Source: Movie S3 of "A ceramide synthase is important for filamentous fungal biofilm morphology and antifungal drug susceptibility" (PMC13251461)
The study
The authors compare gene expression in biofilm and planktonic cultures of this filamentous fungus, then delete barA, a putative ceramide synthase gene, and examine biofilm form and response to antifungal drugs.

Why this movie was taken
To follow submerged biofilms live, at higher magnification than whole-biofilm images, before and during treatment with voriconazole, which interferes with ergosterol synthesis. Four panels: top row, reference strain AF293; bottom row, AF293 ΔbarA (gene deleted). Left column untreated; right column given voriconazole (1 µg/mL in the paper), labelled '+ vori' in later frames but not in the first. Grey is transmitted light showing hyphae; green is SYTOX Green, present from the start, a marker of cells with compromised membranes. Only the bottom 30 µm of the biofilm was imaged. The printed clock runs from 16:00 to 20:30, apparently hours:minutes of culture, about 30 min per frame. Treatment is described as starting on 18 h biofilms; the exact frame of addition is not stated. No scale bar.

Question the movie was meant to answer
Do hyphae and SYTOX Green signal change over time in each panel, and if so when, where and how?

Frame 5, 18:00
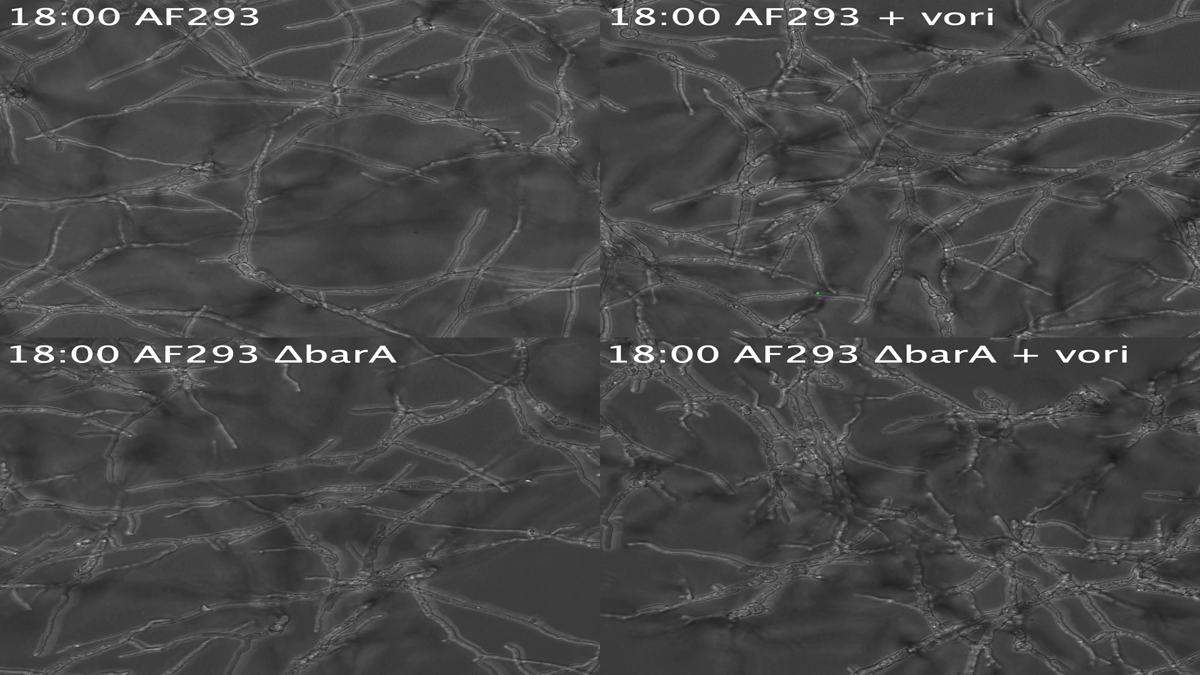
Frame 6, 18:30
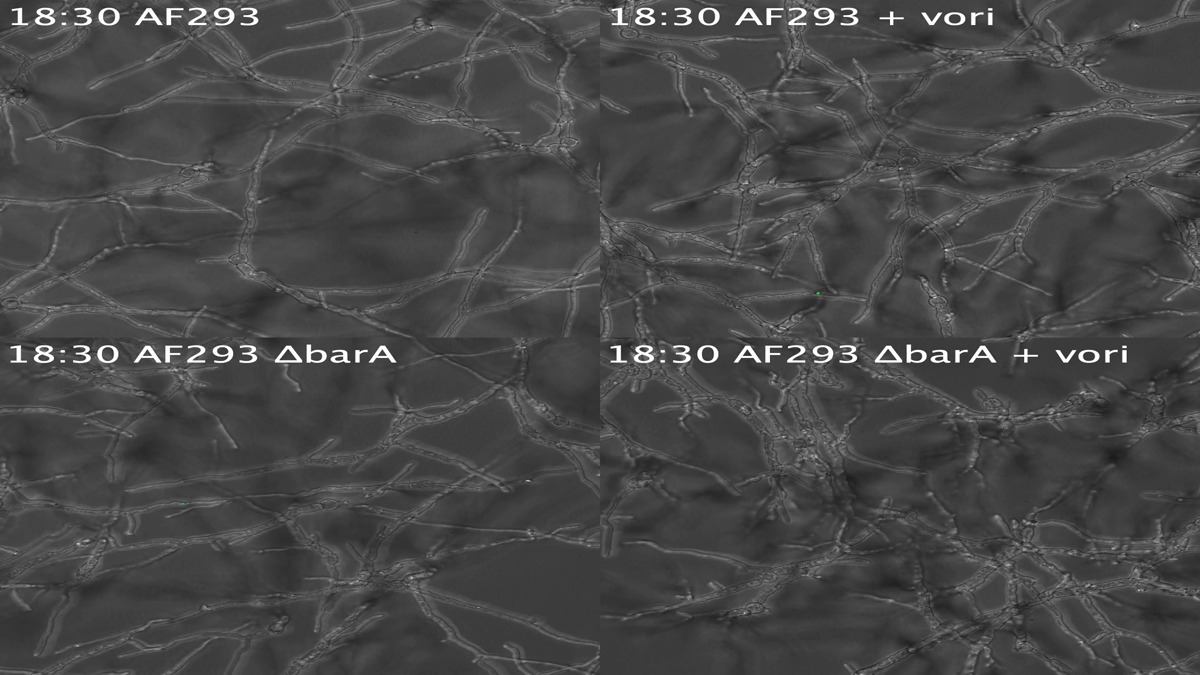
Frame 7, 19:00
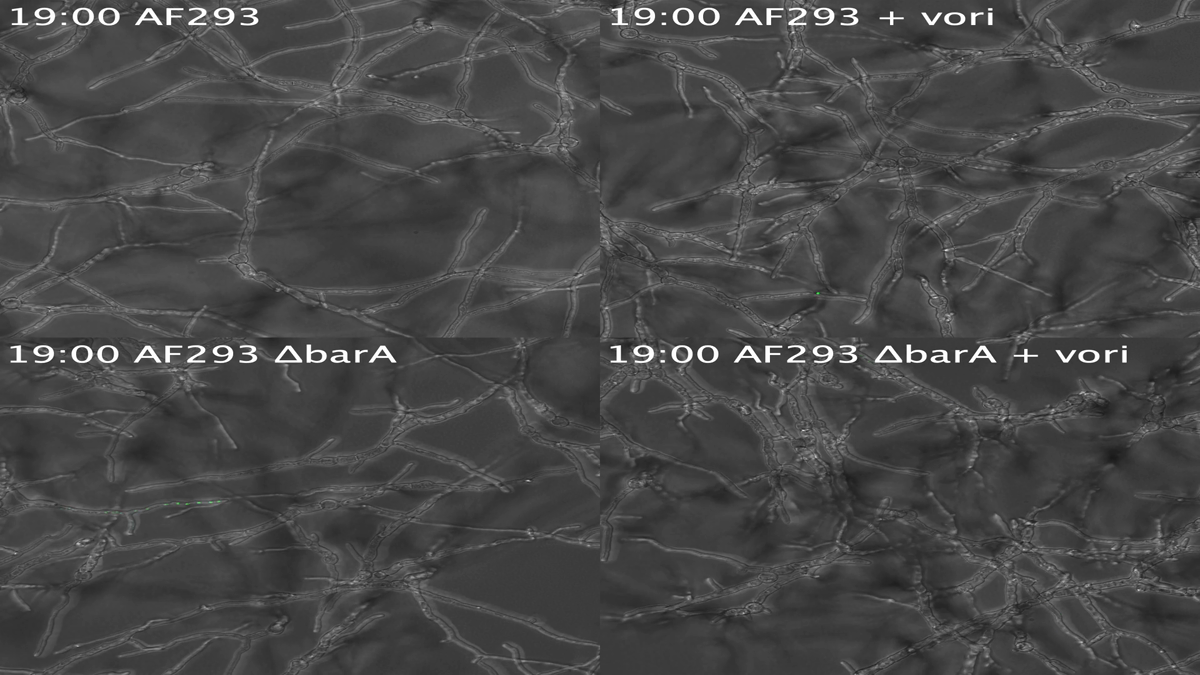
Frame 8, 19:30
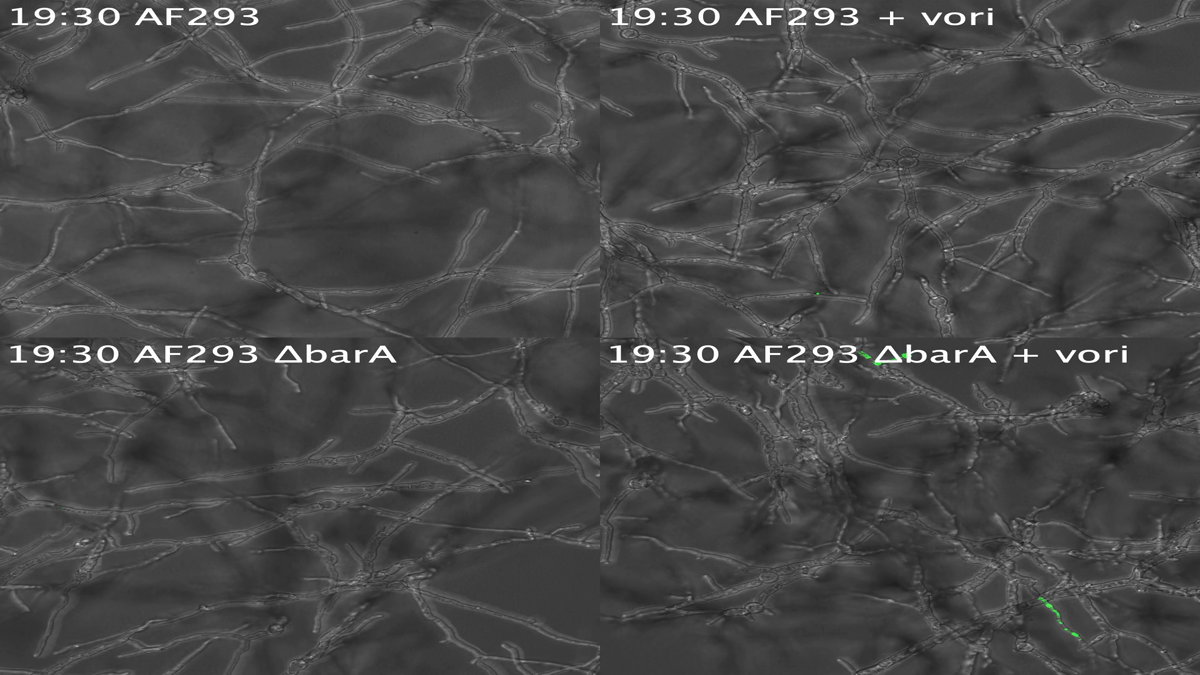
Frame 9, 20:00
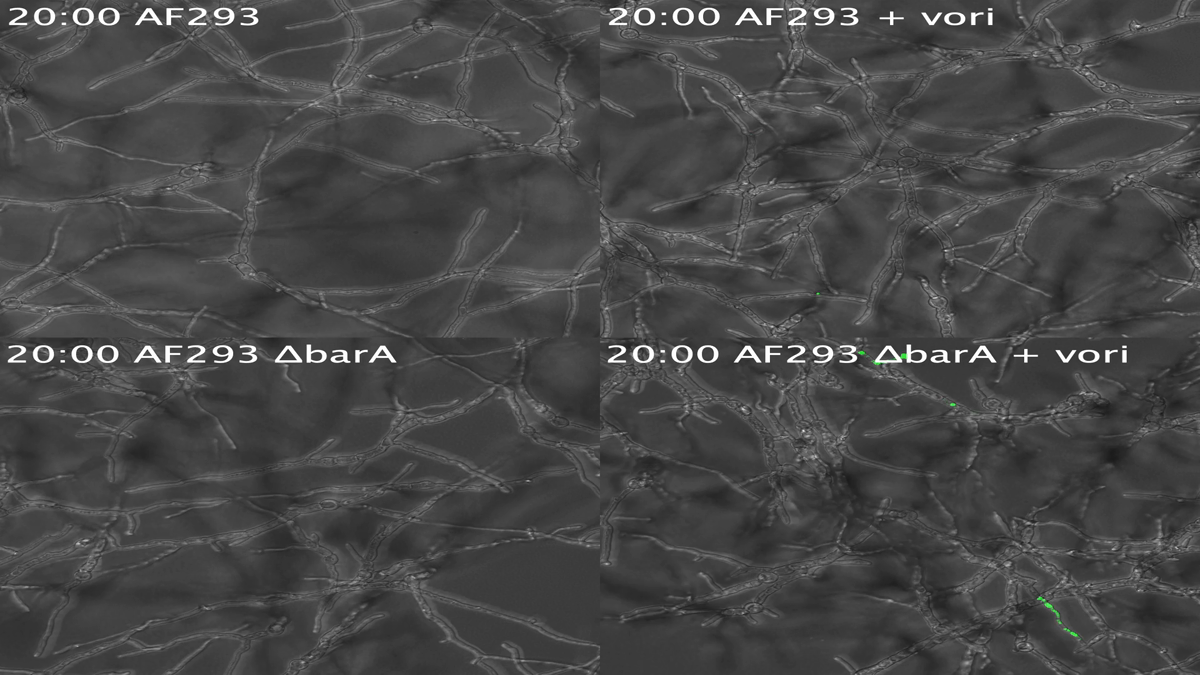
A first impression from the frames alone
The only biofilm that keeps growing at its base is also the only one that dies widely. Seen: basal tips nearly stop by 18:00 in both AF293 panels and untreated ΔbarA, while treated ΔbarA keeps extending and branching at a reduced rate and later stains at several sites. Inference: growth may create the vulnerability, because new membrane must be made without normal sterols, while arrested hyphae are sheltered. Alternatively the drug in this mutant may interfere with the response that normally arrests growth, or this field may just be less depleted. The apparent protection of AF293 could then partly be growth arrest rather than BarA function.

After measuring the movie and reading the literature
Drug-treated mutant biofilm base keeps growing while lysing
In movies of two fungal strain backgrounds, the lower biofilm layer nearly stops growing by about 18 h in six of eight panels, while the two panels of the ceramide-synthase mutant given voriconazole keep extending and branching slowly as their cells begin to burst, but bursting does not favour the hyphal parts that had just grown.

The lower layer of an Aspergillus biofilm stops growing as it matures. In Movie S3 three of four panels have nearly stopped by about 18:00. After registration and removal of stained regions, new hyphal area between 18:30 and 20:30 was 0 px in untreated AF293, 71 with voriconazole, 12 in untreated ΔbarA, but 1459 px at 27 sites in ΔbarA with voriconazole, and similar at two other thresholds. It is spread over all four quadrants, and tips visibly advance. The measure finds early growth in every panel, so the near-zeros are real. Stain spreads only in the treated mutant, from 19:30.

It repeats in the one comparable movie, S4, in a second strain: 19, 16, 112 and 3414 px. So the pattern is seen in 2 of 2 treated mutant fields and 0 of 6 others. The label marks drug addition, between 16:30 and 17:00; growth therefore lasts hours under drug. Treated AF293 was denser and slower from the start, a weak comparison.

Does growth cause death? Within fields, the test came out against the local version. Stain began within 5 px of earlier growth at 4 of 7 sites in S3 (chance 2.5) and 13 of 34 in S4 (chance 13.3); new segments later lay within 5 px of stain in 4 of 50 (chance 4.1) and 4 of 30 (chance 9.2). Following hyphae 60 px, S3 growers lay farther from stain than chance, S4 growers did not differ. One distance mean in S4 leaned the other way (p 0.035). Coincidence thus holds for panels, not for freshly grown segments; whole compartments were not traced.

Why growth persists is untested. The untreated mutant arrests or nearly so, and treated wild type arrests, so neither drug nor mutation alone suffices in these fields. A less depleted base, a block to quiescence, or a field difference remain open; pre-drug growth differed between panels, in opposite directions in the two strains. That an inactive, oxygen-poor base resists azoles is already known, and azole killing needs respiration and normally follows growth inhibition.

The source paper reports the lysis and shows only last frames in Fig 6F; in the passages read I found no mention of continued growth, though its discussion suggests a role of C18 ceramides in quiescence. No other report surfaced in the searches. This is a repeated, unreported observation with an open cause, resting on one field per condition. Adding drug before and after arrest, with basal oxygen measured and compartments followed, would decide.

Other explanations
1. Growth creates vulnerability locally, at newly made hypha (about 10%). For: panel-level coincidence, 2 of 2; mean distance from stain onset to earlier growth in S4 slightly shorter than chance (p 0.035). Against: stain onsets within 5 px of earlier growth 4 of 7 in S3 (chance 2.5, P 0.20) and 13 of 34 in S4 (chance 13.3, P 0.61). New segments within 5 px of later stain 4 of 50 in S3 (chance 4.1) and 4 of 30 in S4 (chance 9.2, P 0.03 for fewer). Following hyphae for 60 px: S3 9 of 50 (chance 24.6, fewer), S4 29 of 30 (chance 27.0, no difference). Stain is clustered, so these chance levels are approximate; whole compartments were not traced and follow-up ends at 20:30.
2. Ceramide loss plus altered sterols blocks entry into quiescence (about 20%). For: source paper speculates that C18 ceramide regulates quiescence; untreated mutants still grow at 26 h in 2 of 2 movies. Against: untreated ΔbarA arrests on time in S3; late arrest in S1/S2 may reflect slower extension and filling.
3. Field or well difference (about 25%). For: n = 1 field each; CEA10 ΔbarA+vori grew fastest before drug (1610 vs 364-1189 px). Against: AF293 ΔbarA+vori grew more slowly before drug than untreated ΔbarA (582 vs 1732) and had more cover (0.328 vs 0.226) yet did not arrest; same outcome in both strains.
4. Independent effects: drug sensitises the mutant, and lysis above frees nutrients (about 7%). Growth precedes the first stain in both fields, but only the bottom 30 µm was imaged, so earlier lysis above is not excluded.
5. Artefact of focus, drift, overlay or swaying (about 3%): registration, green exclusion, three thresholds and visible tip advance argue against.

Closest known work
Nearest opened: PMC6078979 (passages): voriconazole on wild-type A. fumigatus inhibits growth within the first hour, wall patches need over 2 h, compartments then burst; killing depends on the respiratory chain. Same: delayed lysis, activity-dependent killing. Differs: no biofilm base, no barA, growth stops before killing. 
PMC8389518 (opened, passages): review; low-oxygen biofilm regions strikingly azole-resistant, tied to metabolic activity. So "inactive base is sheltered" is already known. Differs: no failure to arrest under drug.
PMC13251461 (source, opened): same movies and lysis; growth under drug not described in passages read.
PMC3084840 (abstract only): Fusarium Bar1 loss removes the tip sterol domain and disturbs growth.
PMC10100717, PMC13055245 (abstracts only): voriconazole persistence, including slow-growing persisters. PMC13343850 (abstract only): iron starvation gives azole tolerance through mitochondria.
Left as new: only that the ΔbarA+vori base keeps growing while the other three panels arrest, in 2 of 2 movies.

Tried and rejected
Frame differences alone: mix drift, focus and growth. Area metric without SYTOX exclusion: overstates S4 treated ΔbarA (4486 vs 3414). Onset-to-growth distance: S3 median p 0.15, mean p 0.38; S4 median p 0.43, mean p 0.035; not consistent, and not upheld by the 5-px count in a check. Fate of new segments: no enrichment. The synthetic control in a check only shows that planted stain is recovered (0.55-0.61 of new pixels vs under 0.01 of old). My first draft gave p about 0.01 for avoidance in S4 and said bursting was mostly in older compartments and branch points; the first is corrected to P 0.03, the second was not counted and is withdrawn. A check returned nothing and was rerun as a check. S1/S2 as age-matched arrest controls: rejected, cultures lag by hours.

